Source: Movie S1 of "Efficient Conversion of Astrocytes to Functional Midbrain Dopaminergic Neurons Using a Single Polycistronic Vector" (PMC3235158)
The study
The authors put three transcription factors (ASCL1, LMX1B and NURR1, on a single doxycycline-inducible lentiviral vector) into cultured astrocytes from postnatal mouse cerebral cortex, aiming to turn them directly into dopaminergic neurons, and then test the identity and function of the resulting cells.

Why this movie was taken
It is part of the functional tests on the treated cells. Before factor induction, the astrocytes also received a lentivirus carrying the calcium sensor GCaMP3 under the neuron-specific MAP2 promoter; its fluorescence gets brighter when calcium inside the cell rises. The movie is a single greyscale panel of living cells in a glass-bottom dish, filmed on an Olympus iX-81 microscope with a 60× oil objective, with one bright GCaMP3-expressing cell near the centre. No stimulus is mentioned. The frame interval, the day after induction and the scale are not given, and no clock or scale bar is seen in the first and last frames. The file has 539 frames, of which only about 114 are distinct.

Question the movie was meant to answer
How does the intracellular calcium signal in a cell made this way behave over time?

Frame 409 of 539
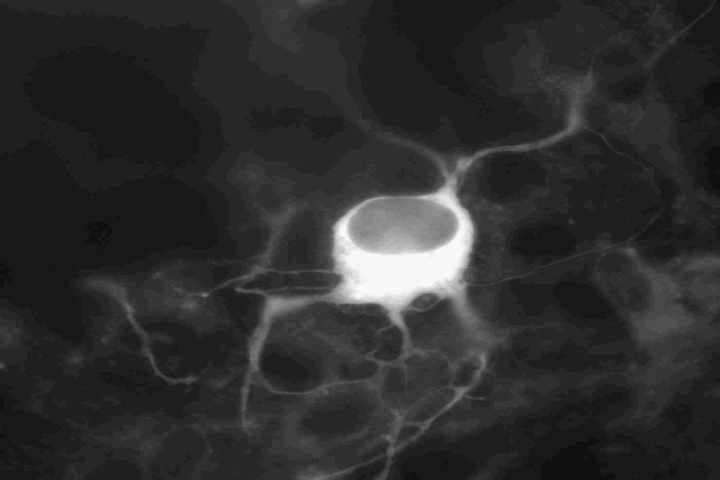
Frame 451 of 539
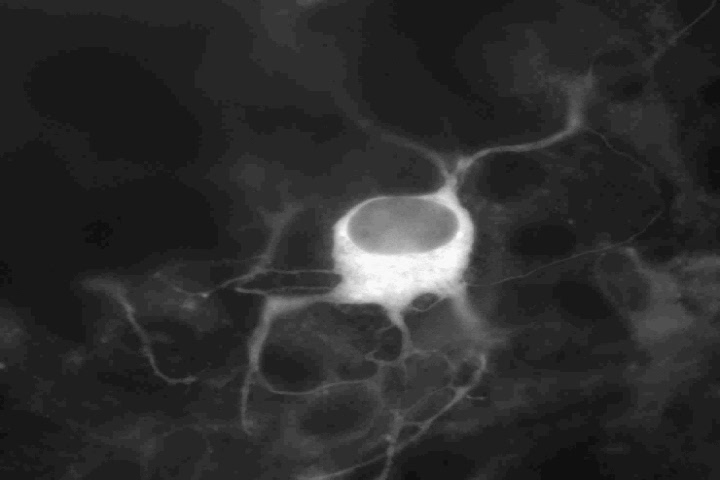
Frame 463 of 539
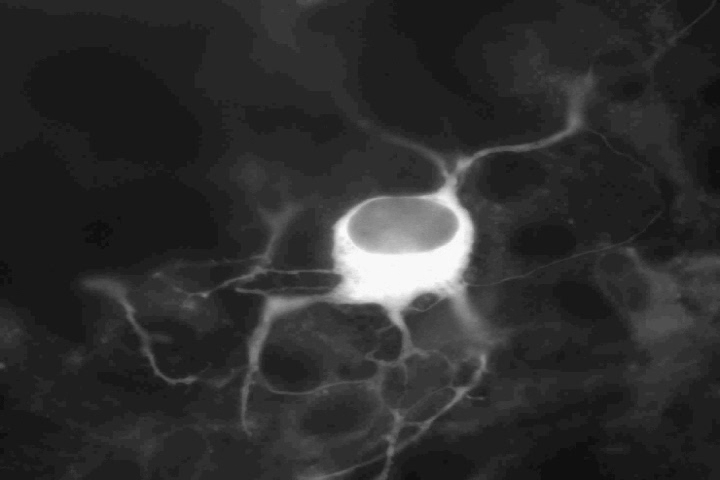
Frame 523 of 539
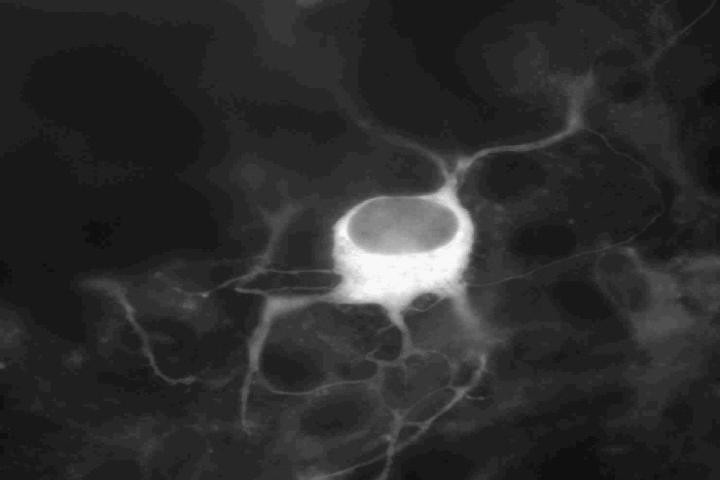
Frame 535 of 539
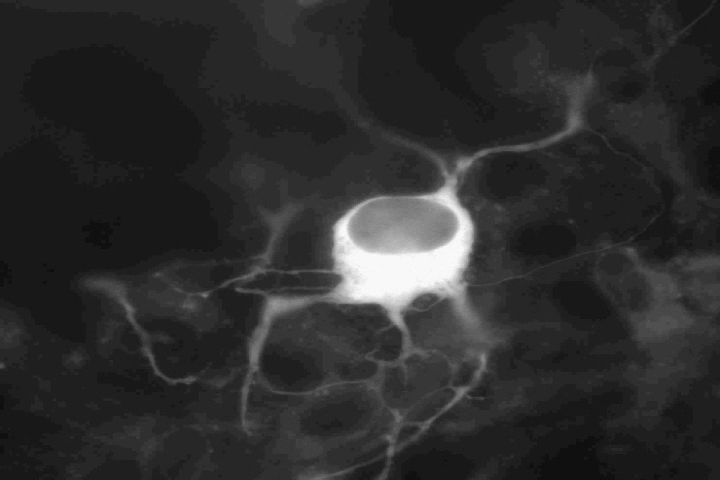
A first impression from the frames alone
Neighbouring cells brighten one territory after another and stay bright, out of step with the reporter cell. Seen: three adjoining dim territories gain signal in turn (about frames 379-417, 411-447 and 441-477). The first two gain about 15% and 20%. In the close-ups from about frame 428 the area between the middle and outer lower processes is evenly brighter up to the bordering processes, as a single cell's territory would be. The rise begins during the central cell's fourth decay, continues through its quiet phase and does not fall with its fifth decay, so glare from the central soma is a poor explanation. Established: astrocytes can pass slow calcium signals through gap junctions or released ATP, and flavoproteins give metabolic autofluorescence near GFP wavelengths. Inference: this could be a slow glial calcium signal seen through weak promoter leak, a light- or activity-driven metabolic change, or thin cells moving or shifting focus. The background does not mention neighbour activity.

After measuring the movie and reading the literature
Slow glow sweeps through patch beneath pulsing neuron
While the labelled neuron flashes all at once about every three and a half seconds, a dim cell-shaped patch beneath it lights up once as a slow front, taking about two and a half seconds to cross, and stays brighter to the end of the film, which may be a calcium wave in a weakly labelled neighbour.

What cannot be tested comes first. There is one event in one movie, with no second dye, no stain and no sensor-free control. That the light means calcium, that the patch is glial, and what set it off are all inference.

What is seen is firm. The bright neuron pulses five times, and each rise occurs within one frame at 9 of 9 sites. Around its fourth pulse a dim patch near (420,375) begins to brighten. The brightening moves up and right, past the soma's lower edge and the outer process, and reaches (535,295) about 80 frames later. Half-rise times never go backwards at 10 of 10 points on that path. Gains are 22%, 29%, 17% and 13%, and 84-89% of each remains at the end, while seven control areas only fade.

The first reader saw three cells in turn. The difference images show one connected spindle-shaped area, so a front crossing one cell is simpler. The thin tail is too weak to order. Image shift is at most 0.15 pixel and sharpness is steady. Small pulses from the neuron still ride on the area, but the step rises in the neuron's trough and remains.

The best reading is a slow calcium wave in a weakly labelled neighbour. The astrocyte culture received the MAP2-GCaMP3 virus before conversion, so this is plausible. With the authors' time axis and a guessed nuclear size the speed is roughly 5 micrometres per second, within published astrocyte waves. Against it, the added light does not amplify the visible texture, so a sliding thin sheet or a redox change remains possible. Weaker slow patches appear elsewhere in two earlier cycles; they may be compression steps, but this may not be the only slow change in the film.

The paper plots the event without remark. Region 1 of Fig 4E lies at the patch's edge. It alone of four curves climbs before the fifth pulse and fails to return, and the same spot measured here behaves likewise. The late part of that curve therefore appears to mix neuron and neighbour. The rhythm claim stands on the other three regions.

Glial waves beside neurons, evoked or spontaneous, are well known. What is new is only the setting. A causal link to the neuron is weak: one of five cycles. Next: a red calcium dye in all cells, a GFAP stain afterwards and a dish without GCaMP3.

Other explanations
1. A thin sheet, process or out-of-focus object sliding into place: about 15%. For: an advancing edge and a smooth added layer. Against: T2 does not dim as T1 and T3 brighten, the outline stays fixed, and about 140 px in under 3 s is very fast for cell crawling (established knowledge). Local 15-85% rise takes 6-54 frames, which does not separate the two.
2. A non-calcium change in the neighbour (flavoprotein redox, pH, light damage): about 12%. For: continuous illumination, late and sustained. Against: an ordered front within one outline. No sensor-free movie exists.
3. A late local rise in a thin sheet of the labelled neuron: about 5%. Against: 9 of 9 neuron sites rise within one frame.
4. Glare from the soma: about 2%. It explains the small pulses riding on the area but not a step that rises in the neuron's trough.
5. Codec or focus artefact: about 4%. Compression steps exist (key frame at 241) and may explain the weaker patches elsewhere, but this event reaches 18 grey levels, is cell-shaped, and appears in the authors' own plotted curve.
6. Several cells in relay, as the first reader wrote, is a variant of the best reading: not needed, not excluded.

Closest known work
Nearest: PMC2577300 (opened at passages). In hippocampal cultures, stimulated neurons trigger astrocyte calcium waves at 7 (2-17) micrometres/s, and it says astrocyte waves also occur spontaneously in culture. Same: a slow front in glia beside neurons. Differs: dye-loaded, stimulated, multicellular.
PMC3342170 (opened at passages): stem-cell-derived human neuron/astrocyte cultures with spontaneous astrocyte oscillations and mechanically evoked waves at 5.6 micrometres/s.
PMC5640625 (opened at passages): mechanically evoked waves at 9-23 micrometres/s, with a near zone staying high for minutes.
PMC3893197 (opened at passages): spontaneous slow events up to about 200 s in striatal neurons and astrocytes, in slices.
Left as new: only the setting, one such event in a dish of directly converted cells, and its effect on one published trace.

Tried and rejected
Stage drift and focus change. Soma glare, by regressing out nucleus and process. Spread within the neuron itself. An earlier event whose tail opens the movie: T1 and T3 fall 12-13% early, but ground beside the soma falls 11%, so not distinguishable from bleaching. Separate cells: half-rise map is continuous in the main body. Not resolved: the weaker slow patches at the right and bottom in earlier cycles, and whether the tail belongs to the same cell.

